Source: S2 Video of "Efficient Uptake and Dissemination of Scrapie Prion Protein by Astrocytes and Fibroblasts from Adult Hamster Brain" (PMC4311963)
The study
The authors culture neurons, astrocytes and fibroblasts from adult Syrian hamster brain, add purified, fluorescently labelled scrapie prion protein (PrPres, from brains infected with the 263K strain), and follow by live confocal microscopy how each cell type handles it over hours to days.

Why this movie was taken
It looks at a very early time, 2 h after PrPres was added. It shows an astrocyte in a non-neuronal culture (cortical cells grown in serum-containing medium). The PrPres was sonicated into small aggregates before use. The only signal is Alexa Fluor 647 attached to PrPres, shown as white on black; the cell itself carries no marker, so its outline is not directly shown. Single panel; cyan arrows were added by the authors to point out two selected particles as examples. A clock is printed in the frames: 0.5 s to 59.7 s, about 0.5 s per frame. Scale bar 5 µm. Whether it is a single optical plane is not stated.

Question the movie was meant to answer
How do the labelled particles behave over one minute at this early time, and does that indicate whether they are on or inside the cell?

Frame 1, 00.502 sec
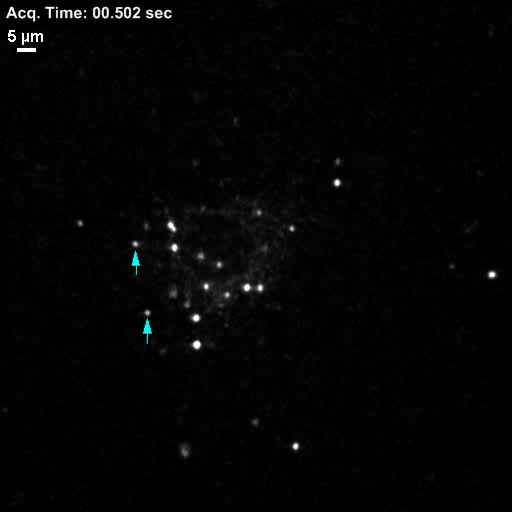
An astrocyte has been exposed for 2 h to sonicated PrPres, a protease-resistant, misfolded form of the prion protein that can convert the host's normal PrP. Astrocytes carry normal PrP and sulfated glycans on their surface, and in other cells both can bind such aggregates. Bound material may then be endocytosed and carried by motors along microtubules toward late endosomes and lysosomes. The Alexa dye marks PrPres alone and stays bright in acidic compartments, so a spot looks the same on the membrane or in an endosome. Motion has to help separate them: fixed particles could be stuck to membrane or substrate, random wandering would fit surface diffusion or a tethered vesicle, and fast directed runs would favour transport inside the cell.

PrPres is now present as separate particles of very unequal brightness, probably reflecting different dye loads, since most spots are too small to size. Many gather around a faint, mottled haze enclosing a darker area roughly 20 µm across, probably the cell body around its nucleus; the haze could be dim PrPres or autofluorescence. The two arrowed particles lie outside it, perhaps over thin cytoplasm, and others lie farther away, possibly on the substrate. One still frame cannot show which particles are internalised.

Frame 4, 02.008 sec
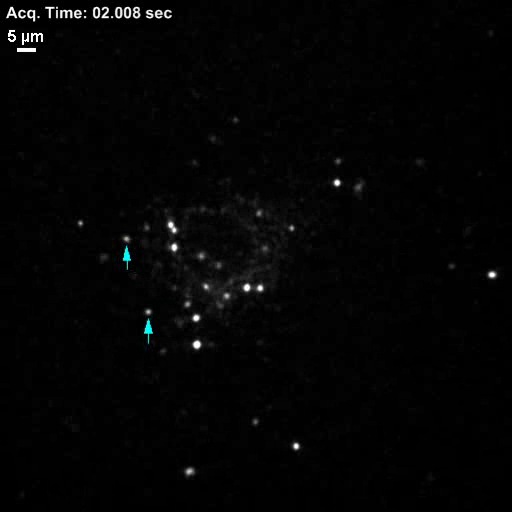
The astrocyte now appears to carry some of the PrPres inside, along its cytoskeleton. The upper arrowed particle runs about 2.6 µm away from the presumed cell body in 1.5 s, advancing in the same direction at every time point with uneven steps. This averages roughly 1.7 µm/s, within the range of vesicles pulled along microtubules. If plus ends point outward here, as is usual, a kinesin is the likely motor, although such a short run cannot exclude flow or surface motion.

The lower arrowed particle barely shifts and most bright spots stay put, so neither cell nor stage is drifting; these could be docked vesicles or aggregates stuck outside. One bright pair beside the nucleus separates slightly, showing two distinct particles. Well away from the cell, a spot moves nearly 6 µm while blurring and sharpening, probably unbound PrPres passing through focus in the medium. Speed alone therefore does not prove uptake.

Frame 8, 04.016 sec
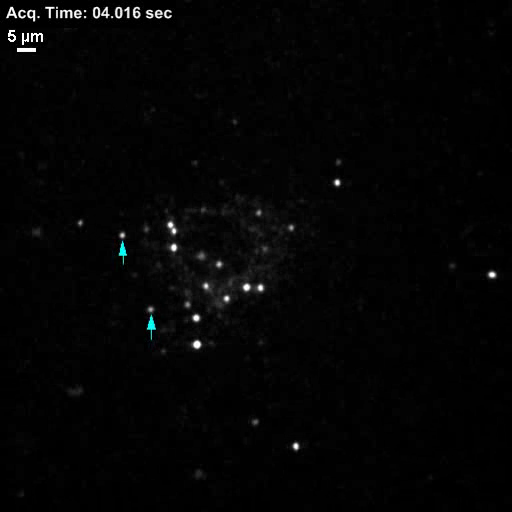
The astrocyte's PrPres cargo now looks like stop-and-go traffic in both directions, which fits motor-driven vesicles better than medium flow. The upper arrowed particle makes one more outward step, about 1 µm in the first half second, then nearly stops for the remaining 1.5 s. Its carrier may have detached from its track, met an obstacle or entered a tug-of-war between opposing motors.

The lower particle, nearly still before, creeps about 0.9 µm toward the presumed cell body, near 0.5 µm/s. Dynein could pull it inward if microtubule minus ends lie near the nucleus, but so slow and short a path could also be surface movement or a tethered aggregate wandering. A spot beside the nucleus shifts about 0.6 µm, whereas the brightest particles hold still, so drift is excluded.

Well below the cell, the particle that had just travelled more than 5 µm holds almost still for a second, then shifts, blurs and fades, as loose PrPres leaving focus would.

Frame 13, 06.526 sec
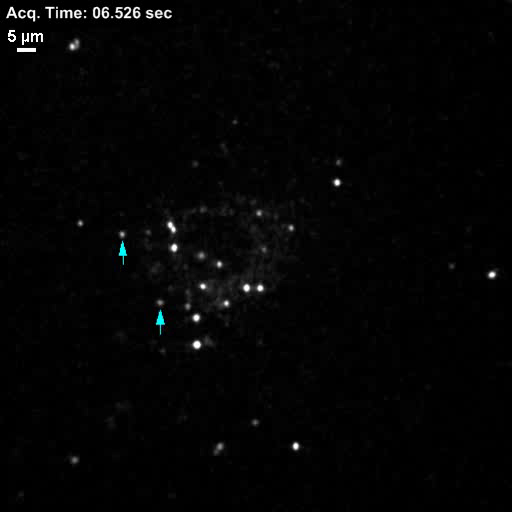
The astrocyte now appears to haul PrPres inward as well as outward. The lower arrowed particle's creep becomes a sustained run of about 3 µm toward the presumed cell body, speeding up from under 0.5 µm/s to nearly 2 µm/s without a reversal. That makes the tethered wandering I suggested earlier unlikely. An endosome pulled by dynein is probable, although surface-bound PrPres can also be carried inward by a flow of membrane and actin, usually at much lower speeds.

The upper particle stays parked, so each cargo starts and stops independently, which argues against a shared flow. One spot at the edge of the perinuclear haze moves steadily outward by about 1.3 µm, and the close pair beside the nucleus narrows again, more like jitter than fusion. The brightest particles remain fixed.

Well outside the cell, blurred particles appear and jump between time points, as loose PrPres in the medium would. Their erratic motion contrasts with the arrowed particle's consistent path.

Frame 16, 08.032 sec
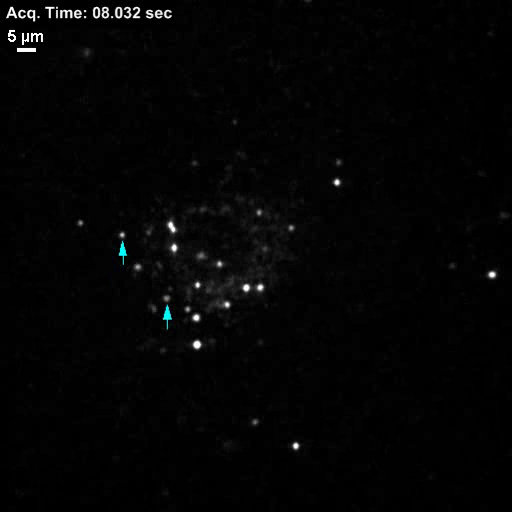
The astrocyte keeps drawing the lower arrowed PrPres particle inward, and this longer run strengthens the case for dynein hauling an endosome. It advances another 2 µm or so toward the presumed nucleus without reversing, at about 1.5 to 2 µm/s for the first second and roughly half that at the end. Its inward path since it began creeping now totals about 6 µm, which random wandering could hardly produce.

Meanwhile, a spot in the haze below the nucleus moves about 1.4 µm at a steady 0.9 µm/s, sideways along the nuclear edge and broadly against the arrowed cargo's heading. The upper particle stays parked. A shared flow could not easily do all three; individually engaged motors could.

A new spot sharpens between the two arrowed particles, displaced outward. If it is the faint smudge seen earlier, its jumps reach several µm/s, fast for a motor, so it may be loose PrPres in the medium. Well outside the cell, several particles blur and vanish, probably leaving focus.

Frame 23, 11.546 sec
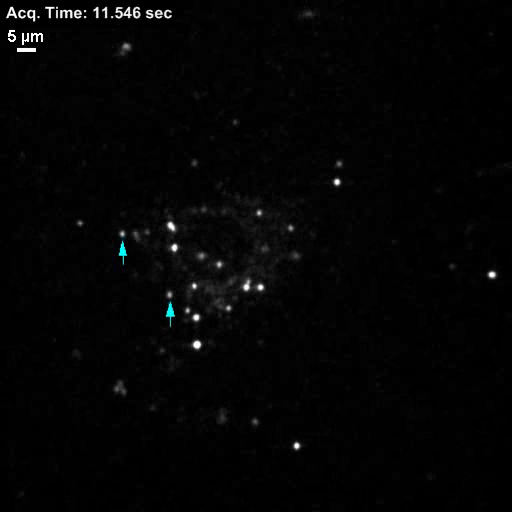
The astrocyte's inward cargo pauses and then resumes, the stop-and-go pattern expected when a motor loses and regains its track. The lower arrowed PrPres particle stalls for about a second, edges forward, then covers roughly 0.8 µm toward the presumed nucleus in the last second. Its heading still fits a dynein-hauled endosome better than random drift, though less strikingly than the earlier fast run.

The upper particle remains parked. In the haze below the nucleus, one spot moves about 0.7 µm farther sideways along the nuclear edge and stops, while another creeps about 1 µm outward over roughly 2 s. Beside one of the brightest particles there, a dimmer spot separates late on, probably a vesicle leaving an unresolved pair; fission or simple passage nearby is also possible.

The smudge between the arrowed particles vanishes within half a second, supporting loose PrPres. Blurred, shape-changing clusters wander well below the cell, probably tumbling aggregates in the medium.

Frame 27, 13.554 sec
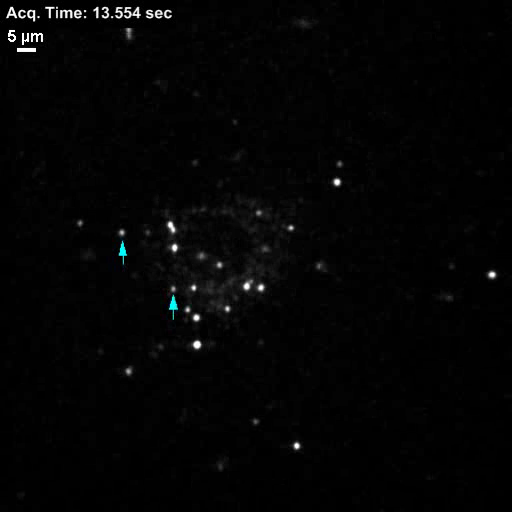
The astrocyte moves its lower arrowed PrPres cargo inward again, now at a fairly even pace. The particle gains about 2 µm toward the presumed nucleus in 2 s, near 1 µm/s without a pause or reversal, bringing its inward path to roughly 9 µm. Resuming the same heading after a stall suggests dynein re-engaging the same or a parallel microtubule. About 6 µm away, a spot at the edge of the haze creeps some 0.5 µm outward, so no shared inward flow carries both. The upper particle barely shifts, and the bright pair beside the nucleus separates again, as in reversible jitter.

The dim spot that appeared beside a bright particle stays close and fades, which weakens my suggestion of a departing vesicle. Below the cell, a loose cluster wanders several µm, changes heading and sharpens into one compact spot. It may be a single free particle smeared by motion during the scan, rather than the tumbling aggregate I proposed.

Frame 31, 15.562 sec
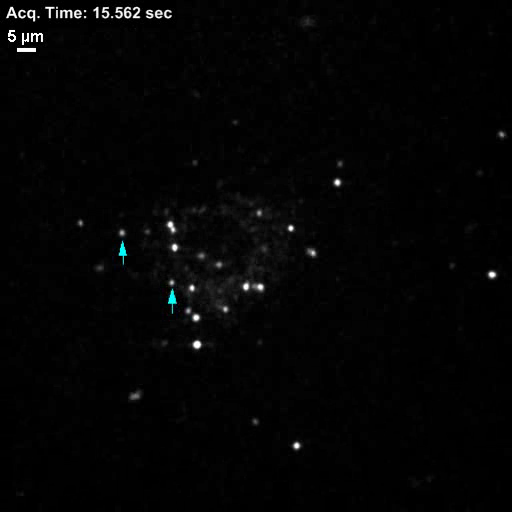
The astrocyte keeps its lower arrowed PrPres cargo moving without a reversal, and its path lengthens by about 1.8 µm to nearly 11 µm. It starts near 0.5 µm/s and ends above 1 µm/s, but now runs mostly along the edge of the perinuclear haze, closing only about 1 µm on the presumed nucleus. A microtubule skirting the nucleus toward an off-centre organising centre would explain this, so dynein remains likely, though the direction alone names the motor less securely than before.

The dim spot beside one very bright particle gradually shifts about 1.5 µm and ends between that particle and its bright neighbour, both of which stay put. This revives the idea I had weakened, a separate vesicle moving between stationary ones. The upper arrowed particle stays parked.

Below the cell, loose PrPres jumps several µm and reappears with two lobes, so a tumbling doublet and motion during the scan both remain possible.

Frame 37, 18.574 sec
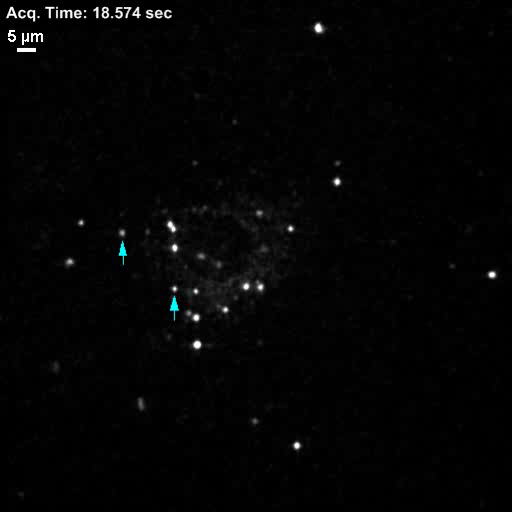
The astrocyte now reverses its lower arrowed PrPres cargo. After edging back for half a second, the particle retraces about 1.8 µm of the path it has just travelled, in two spells near 1 µm/s separated by a half-second stop. Turning straight back along one line fits a carrier with opposing motors; reconstituted vesicles bearing only dynein and a kinesin-3 run, pause and reverse in this way (PMC10662051). My inference of dynein alone weakens, and because neither direction changes the distance from the presumed nucleus much, neither motor can be assigned.

A spot about 6 µm away, deeper in the haze, shifts 1.5 µm in roughly the same direction. Local cytoplasmic flow could link the two, but half of the neighbour's shift comes in one half-second step while the arrowed particle barely moves, and brighter spots close by stay fixed. Separate cargoes fit better. The upper arrowed particle stays parked.

The dim spot between two bright ones reaches the second within about 1.5 s and merges with it; by the end a dim spot shows on another side of that particle. A small vesicle passing or briefly meeting a docked one would look like this. Far from the cell, a blurred smudge becomes a bright compact particle, probably loose PrPres drifting into focus.

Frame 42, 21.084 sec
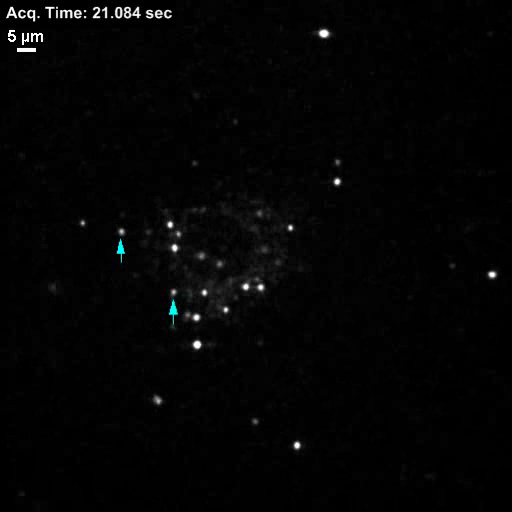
The astrocyte starts moving two other PrPres cargoes while the lower arrowed one slows. Beside the nucleus, one member of the bright pair holds still; the other barely moves for a second, jumps about 1 µm in half a second, then slows, opening the gap from about 1.6 to 3.5 µm. I had called this pair's changes jitter, but this larger, one-way departure fits a carrier engaging a motor better. Its dimming may mean it is also shifting in depth.

The spot near the lower arrowed particle runs about 2.4 µm beneath the nucleus, mostly after the first second and peaking near 1.7 µm/s. The arrowed particle creeps only about 1 µm, nearly at right angles and slightly away from the nucleus. Their diverging paths argue against the shared flow considered earlier, and neither motor can be named. The upper particle stays essentially parked.

At the cell's far side, a spot appears for about a second and vanishes, probably loose PrPres crossing focus.

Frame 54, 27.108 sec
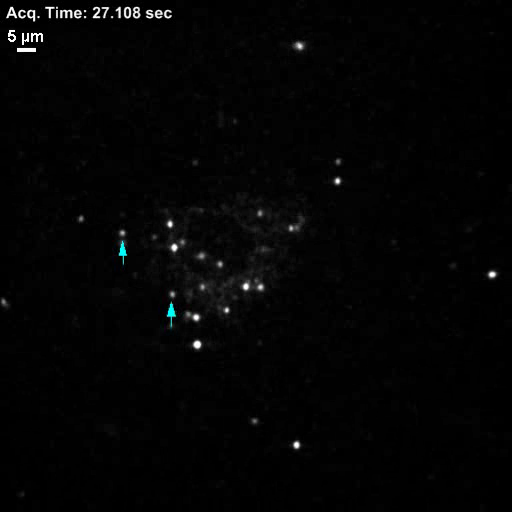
The astrocyte now rests its lower arrowed PrPres cargo: the particle stays put for about 5 s, then shifts only 0.6 µm in the last second, slightly away from the nucleus. Its carrier may be docked, held by opposing motors or between tracks, so a still particle need not be stuck outside.

Other cargoes move independently. The particle that left the bright pair creeps about 2 µm farther, near 0.4 µm/s and always away from its fixed partner, which supports departure over jitter. A fainter spot beyond it edges some 2 µm toward the nucleus. The spot right of the lower arrowed one moves about 1 µm, turns toward the nucleus, then drifts partway back, perhaps switching tracks or motors. The upper particle creeps under 0.5 µm.

Nearly 60 µm from the presumed nucleus, a bright particle covers about 7 µm net but backtracks on the way, its path nearly twice as long and its jumps reaching about 5 µm/s. This is probably loose PrPres wandering in the medium, and it contrasts with the nearly straight runs of the lower arrowed cargo.

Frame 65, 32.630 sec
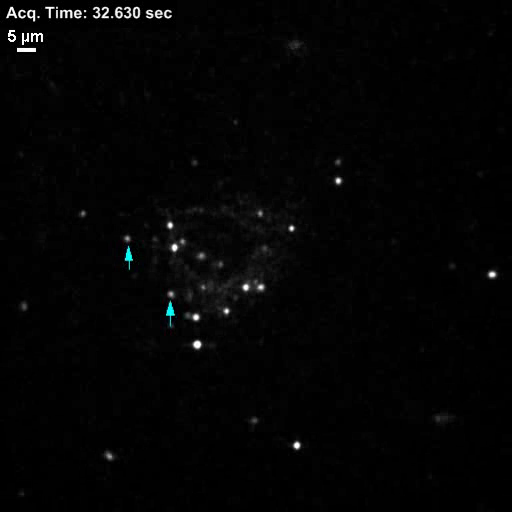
The astrocyte now brings its upper arrowed PrPres particle back toward the cell body. After long parking at the end of its outward run, it shifts about 1.1 µm in the first 1.5 s, pauses for about a second, then creeps a further 0.9 µm, all obliquely inward. A vesicle switching to dynein is probable, since the first part came as a burst, but the slow remainder could also be membrane-bound PrPres carried by the cell surface. A particle about 11 µm farther out shifts just over 1 µm on a different heading, so a single flow carrying both is unlikely.

The lower arrowed particle moves about 0.6 µm, holds for several seconds, then returns close to its starting point, as a tethered cargo or one held between opposing motors might. The particle that left the bright pair has stalled between 5 and 6 µm from its former partner without returning, so its separation was real.

At the cell's far edge, a blurred spot moves some 5 µm away within about 2.5 s and vanishes: a cargo leaving focus or loose PrPres. Loose aggregates elsewhere change shape or defocus.

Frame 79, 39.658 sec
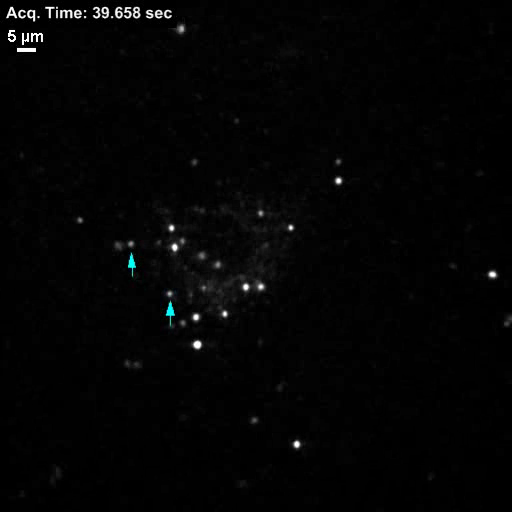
The astrocyte again shifts its upper arrowed PrPres particle in a burst: it sits almost still for about 4.5 s, then covers roughly 1.8 µm in 2.5 s, obliquely toward the cell body. At near 0.7 µm/s after a full stop, this fits a motor re-engaging better than the slow surface creep I considered before.

Three neighbours shift in broadly similar directions over the same few seconds: a particle far outside it by about 2 µm, one beneath the nucleus by about 1 µm, and the bright member of the former pair, which moves about 0.8 µm toward its departed, now stationary partner. A moving patch of cytoplasm or cortex could contribute, so my dismissal of shared flow was too firm here, although their starts are staggered, other bright particles close by hold still, and a faint spot between the arrowed particle and the cell moves earlier.

Beneath the nucleus, a dim spot beside a fixed bright one moves about 2.5 µm outward, mostly within 2 to 3 s, then stops, perhaps kinesin-driven. The lower arrowed particle stays parked.

A blurred patch appears beside the upper particle within the last second. It is probably loose PrPres, not fission of the cargo.

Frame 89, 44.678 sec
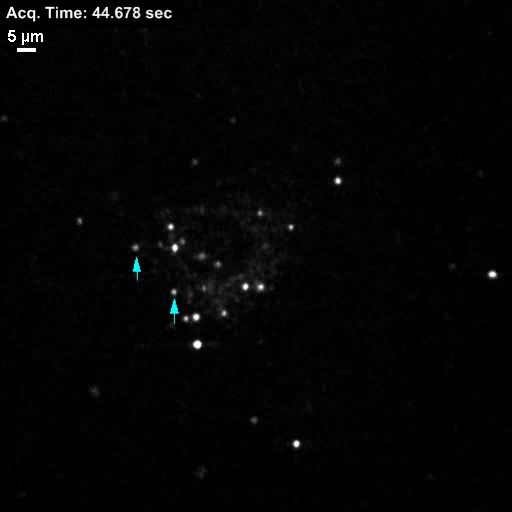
The astrocyte draws three PrPres cargoes inward on different schedules, as separate motors would. The upper arrowed particle eases about 1.5 µm obliquely toward the cell body over the first 3.5 s or so, then nearly stops. At roughly 0.4 µm/s this is slower than its last burst, so dynein under resistance or surface carriage would both fit.

The lower arrowed particle sits parked for about 4 s, then gains just over 1 µm toward the nucleus in the last second. This sudden restart weakens permanent tethering and suits a motor re-engaging.

The dim spot I called kinesin-driven now drifts back about 1.4 µm and sharpens, so it probably carries opposing motors or is shifting in depth. The lower arrowed particle, lying between this spot and the upper one, stays still while both move, which argues against one inward flow carrying all three. Bright neighbours also hold still.

The blurred patch beside the upper particle is gone within about a second, supporting loose PrPres.

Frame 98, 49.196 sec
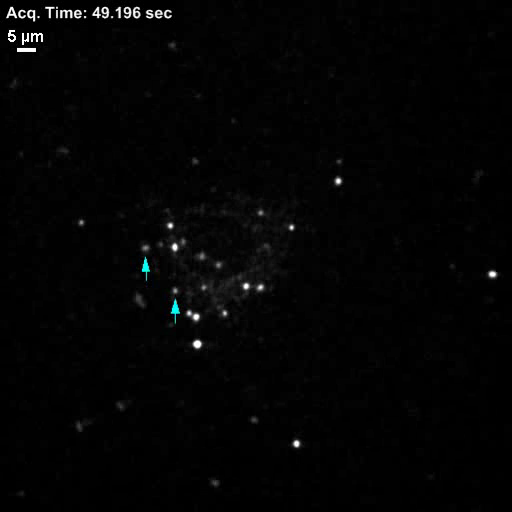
The astrocyte draws its upper arrowed PrPres particle straight toward the cell body at a steadier pace. After almost no movement in the first second, it gains about 2.5 µm at near 0.7 µm/s without reversing. A faint spot directly ahead of it stays put while the gap shrinks from about 6.7 to 4 µm, so membrane or cytoplasm sweeping inward as one sheet is unlikely. A particle far behind does shift about 0.7 µm in a similar direction, leaving weak local flow possible, but an endosome pulled by dynein fits best.

The lower arrowed particle completes its restart with about 0.8 µm toward the nucleus in 1.5 s, then parks. Just below it, the dim spot beside the fixed bright one waits about 3 s, then moves some 1.5 µm toward the nucleus and brightens, so real inward travel now fits better than a depth shift alone.

Outside the haze, a blurred patch jumps about 4.5 µm in half a second, too fast for typical microtubule motors and probably loose PrPres.

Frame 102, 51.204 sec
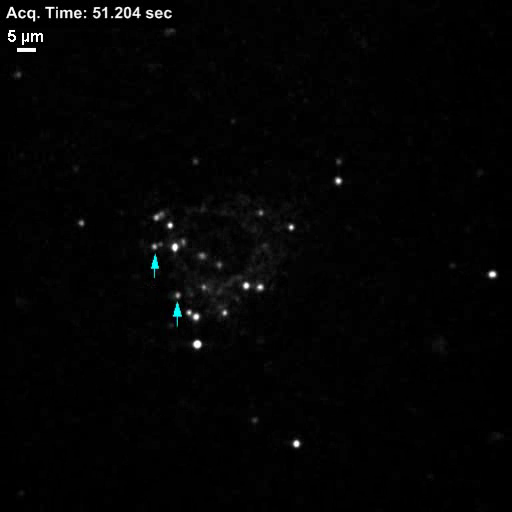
The astrocyte draws its upper arrowed PrPres particle inward faster than before. It gains about 2.5 µm in 2 s, near 1.2 µm/s, with similar steps and no pause or reversal. The faint spot ahead stays fixed while the gap shrinks from about 4 to 1.6 µm, and bright neighbours hold still, which again argues against a shared sweep. This doubtful slow mover now behaves much more like an endosome pulled by dynein, though uptake is still inferred from motion alone.

The lower arrowed particle, parked for the first half second or so, moves about 1.5 µm the other way, slightly away from the nucleus and toward the fixed bright pair below, over half of it in one half-second step near 1.8 µm/s. A switch to kinesin or another track is probable. The dim spot in that pair has stalled.

A blurred patch left of the lower particle shifts, stretches and vanishes, while a two-lobed one appears near the upper particle in the last half second. Both are probably loose PrPres, and they lie too far apart to be linked.

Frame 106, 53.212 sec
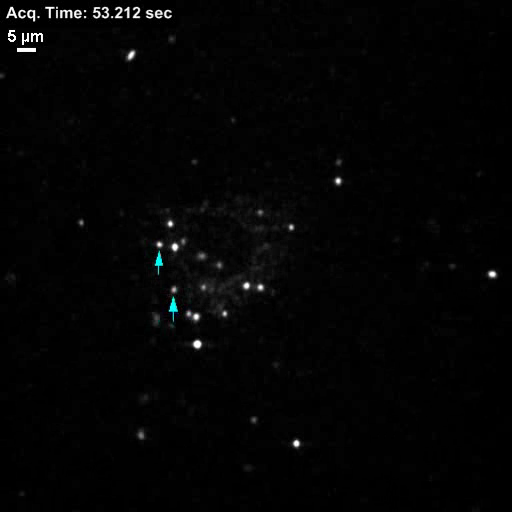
The astrocyte brings its upper arrowed PrPres cargo up to the faint stationary spot that lay ahead of it, now indistinguishable from it. The particle advances at about 0.8 µm/s for 1.5 s, then slows, gaining roughly 1.4 µm. An incoming endosome could be docking or fusing with another there, but passing over or under it would look identical at this resolution. The slowing suits an encounter without proving one.

The lower arrowed particle reverses: after about half a second nearly still, it moves some 1.9 µm back the way it came, peaking near 1.8 µm/s, while the bright pair below stays fixed. Running both ways along a similar path fits opposing motors on one carrier better than surface flow. Its distance from the nucleus barely changes, so naming the motor remains uncertain, including my earlier kinesin suggestion.

The two-lobed patch beside the upper particle disappears within a second. Far from the cell, another particle appears blurred, then sharpens, probably loose PrPres entering focus.

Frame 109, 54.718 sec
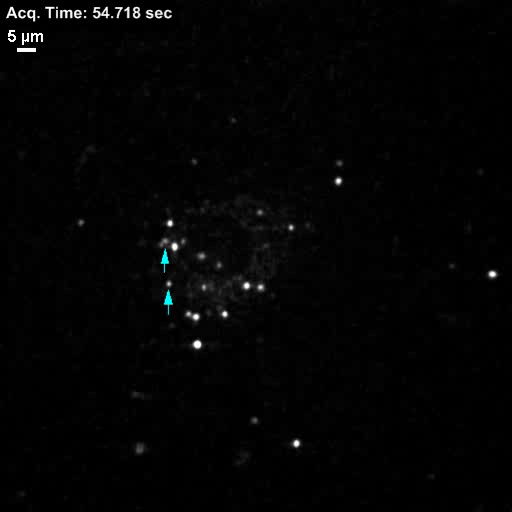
The astrocyte carries its upper arrowed PrPres cargo past the stationary spot it had met, so the stop I suspected was not lasting docking or fusion. The particle starts at below 1 µm/s, speeds up to about 2 µm/s in the last half second and gains nearly 2 µm along roughly its earlier inward heading. A dim spot is left about 1.5 µm behind. The merged spot was brighter than either spot is now, which fits two vesicles overlapping in passing, although a brief contact with exchange of cargo, or fission, would look the same. Slowing near the obstacle and then speeding up suits a motor working through crowded cytoplasm, with dynein still likely.

The lower particle continues another 2 µm or so on its reversed path, peaking near 2 µm/s before slowing. Since it skirts the nucleus at nearly constant distance, its motor stays unnamed. Bright neighbours hold still, ruling out a shared sweep. A blurred patch flashes beside it for a single time point, probably loose PrPres.

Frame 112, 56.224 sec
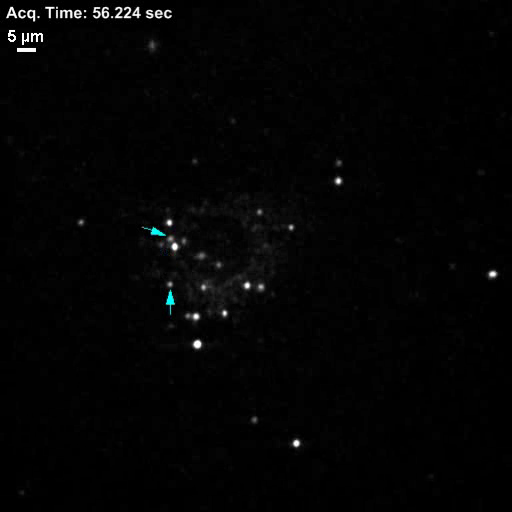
The astrocyte carries its upper arrowed PrPres cargo deeper into the edge of the perinuclear region, threading between two bright stationary particles. The cargo gains about 1.7 µm, starting near 0.5 µm/s after its last fast step and speeding up to roughly 1.5 µm/s, without reversing. The dim spot it passed stays where it was while the gap doubles to about 3 µm, so passing overlap or brief contact now fits better than docking, although transfer of some cargo cannot be excluded. A dynein-hauled endosome remains the best explanation, because a sweeping membrane or cytoplasm should have moved these close neighbours too.

The lower arrowed particle has almost stopped after its fast reversed run, edging only about 0.4 µm toward the nucleus. Its motor has probably disengaged or met resistance, while the upper cargo's motor keeps working.

A blurred patch about 4 µm outside the lower particle changes shape and vanishes within about a second, as loose PrPres would.

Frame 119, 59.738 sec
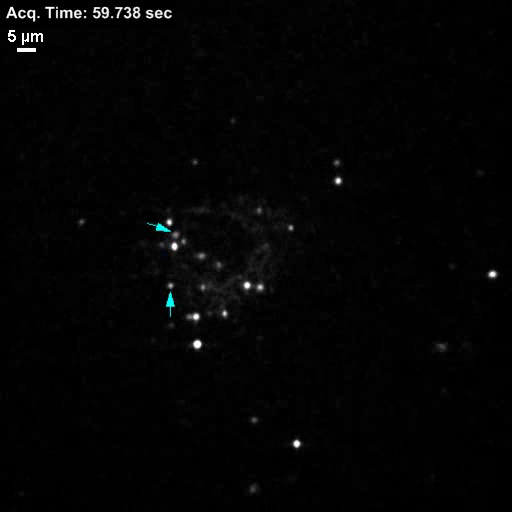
The astrocyte slows its upper arrowed PrPres cargo at the edge of the presumed nucleus. The particle creeps about 0.6 µm in the first second, gains another 1.1 µm over the next 1.5 s, then nearly stops. Both bright particles it threads between stay put, and so does the dim spot it passed, now nearly 5 µm behind, which makes lasting docking there still less likely. A dynein-hauled endosome entering crowded perinuclear cytoplasm would slow like this.

The lower particle stays parked, drifting under 0.5 µm. A blurred patch flashes beside it for one time point, and others come and go away from the cell, probably loose PrPres.

Over the minute, independent starts, stops and reversals beside motionless neighbours make it likely that the astrocyte has internalised at least the two arrowed particles by 2 h. Without a membrane or endosome marker, uptake remains an inference, and the motionless particles could be docked inside or stuck outside.

